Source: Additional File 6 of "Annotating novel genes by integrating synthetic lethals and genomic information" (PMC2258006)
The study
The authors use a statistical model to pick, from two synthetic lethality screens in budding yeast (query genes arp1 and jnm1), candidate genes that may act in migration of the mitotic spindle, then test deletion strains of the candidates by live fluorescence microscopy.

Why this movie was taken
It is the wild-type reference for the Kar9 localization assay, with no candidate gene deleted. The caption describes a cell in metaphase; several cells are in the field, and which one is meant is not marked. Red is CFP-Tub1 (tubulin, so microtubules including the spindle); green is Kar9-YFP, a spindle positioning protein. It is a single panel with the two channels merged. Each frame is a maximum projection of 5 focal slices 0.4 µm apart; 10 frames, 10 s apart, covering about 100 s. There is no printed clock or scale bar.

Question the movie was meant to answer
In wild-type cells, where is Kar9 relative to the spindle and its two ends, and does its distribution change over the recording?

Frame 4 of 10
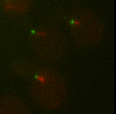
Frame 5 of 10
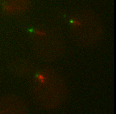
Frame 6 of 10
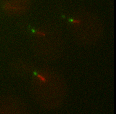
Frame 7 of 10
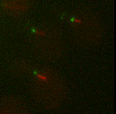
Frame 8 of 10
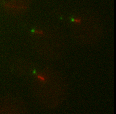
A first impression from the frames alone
Outer Kar9 moves outward and swings toward the spindle axis, vanishes, then the spindle steps the same way. Seen: from frame 4 to 8 the faint outer Kar9 speck drifts steadily away from the mother. Its distance from the main focus grows by about half, and its bearing swings toward the spindle axis. It is gone in frame 9. In frame 10 the spindle moves about two-fifths of its length toward that side, and the main Kar9 focus also dims. Established: Kar9-Bim1-Myo2 sweeps astral plus ends along bud actin, while dynein or depolymerization-coupled cortical capture can pull a pole. Inference: a Kar9-bearing plus end may have grown into the bud and lost Kar9 or shrunk, and the pull followed, so visible Kar9 at the tip could mark guidance and its loss could come before traction. This is one event, the microtubule is invisible, and a brief loss from the imaged slices is possible.

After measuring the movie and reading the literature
Kar9 spot vanishes as yeast spindle steps budward
In one of three normal yeast cells in this movie, a small spot of the guidance protein Kar9 moved outward and vanished while the spindle began a step toward the same side, which fits known bud-directed microtubule pulling, but it is one event and no causal link was or can be tested here.

In budding yeast the metaphase spindle is drawn to the bud by astral microtubules; Kar9 rides on their tips and links them to myosin on actin cables. The first reader saw a distal Kar9 speck move out, vanish, and a spindle step follow, and suggested that losing Kar9 may come before traction.

What cannot be tested comes first. The idea needs many losses aligned to spindle steps, a visible microtubule, faster sampling and motor mutants. This paper offers one clear wild-type event, in one of three tracked cells of one movie, every 10 s. No causal link is shown.

The events themselves are there. The speck is clear in frames 4-8. Its distance from the main Kar9 focus grows from 8.2 to 11.7 pixels with a pause, and its angle to the spindle falls from about 22 to under 5 degrees in one jump, partly because the spindle axis itself turns. In frame 7 it is a split streak, so it may be two spots. In frame 9 it is gone: a copy at a third of its strength would always have been found in the bud area, at a quarter in 89% of positions. The spindle then moves 1.1 and 2.65 pixels toward that side after registration on the mother, the largest two-step budward move of 48 windows in six cells; stage drift does not explain it.

Several measurements go against the proposed order. The move starts in the same interval as the loss. The spindle had backed off by up to 1.6 pixels, so part is a return. Before registration another wild-type cell's two-step move is nearly as large. A uba4-deletion cell moves 2.2 pixels budward with no distal spot detected beforehand, and a YHR127W-deletion cell loses a weak bud spot without a clear step. The main focus dims by 44%, but two other cells' foci dim too, by 31% and 12%.

The best account, inferred, is a Kar9-bearing tip exploring the bud near the time of an ordinary budward pull; whether the two belong to one microtubule is open. Focus loss, two microtubules and coincidence all remain.

The source paper uses the movie to illustrate asymmetric Kar9 and plots only asymmetry classes. The nearest result, bud entry and pivoting followed by rapid spindle movement, is published, as are fading secondary Kar9 puncta and Kar9 on shrinking tips and bud residence predicting alignment. Only an untested timing relation is left.

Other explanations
These can overlap.
1) Two ordinary events coinciding (about 45%): steps of 1-2 px occur in other cells and the spindle had just retreated. Against: largest step measured.
2) The speck left the imaged depth (5 slices at 0.4 um) with its microtubule intact (about 30%). For: brightness rising over frames 4-8, and foci dimming in frame 10 in two cells. Against: no direct evidence.
3) Two microtubules: one loses Kar9, the other pulls (about 25%). For: split streak in frame 7; main focus stays bright near the pole. Against: no second tip resolved otherwise.
4) A dimmed remnant stayed (about 15%): below a quarter of the frame-8 strength it could be missed.
5) Drift, repeated frames or noise (under 5%): checks.
6) Bleaching (under 5%): the speck was at its peak one frame before loss.

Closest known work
Nearest: PMC3983083 (opened in passages): astral microtubules enter the bud, pivot largely by the Kar9 pathway, and rapid budward spindle movements follow (29 events in 16 wild-type cells), sometimes with retraction. Same: bud entry, sweep, step. Differs: tubulin label, not aligned to Kar9 loss.
PMC9859758 (opened in passages): Kar9 tracks growing and shrinking tips; extra puncta fuse with the main one or fade; 9% of wild-type cells lose the main punctum within 3 min. Differs: no spindle-step link in the passages read.
PMC7895971 (opened in passages): Kar9 residence in the bud predicts alignment; not event-aligned.
PMC6080947 (opened in passages): capture-shrinkage pulling at the bud tip; no Kar9 tip label in passages read.
PMC4657329 (opened in passages): Kip2 brings Kar9 to plus ends. PMC6754230: abstract only.
Left as new: only an untested timing relation between distal Kar9 loss and spindle steps.

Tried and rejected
Stage drift (two mothers registered, imposed-shift control). A first registration in a check stuck at whole pixels and was discarded. The injection in a check used darker background away from the bud; it was repeated in the bud area and gave the weaker limit now stated. Rise of diffuse green in the bud at loss: 20.7 to 21.8, too small to use. A retracting lobe beside the main focus in frame 9: seen by eye but not above 6 SD after a single-spot fit. A repeat in the mutants: none clear.

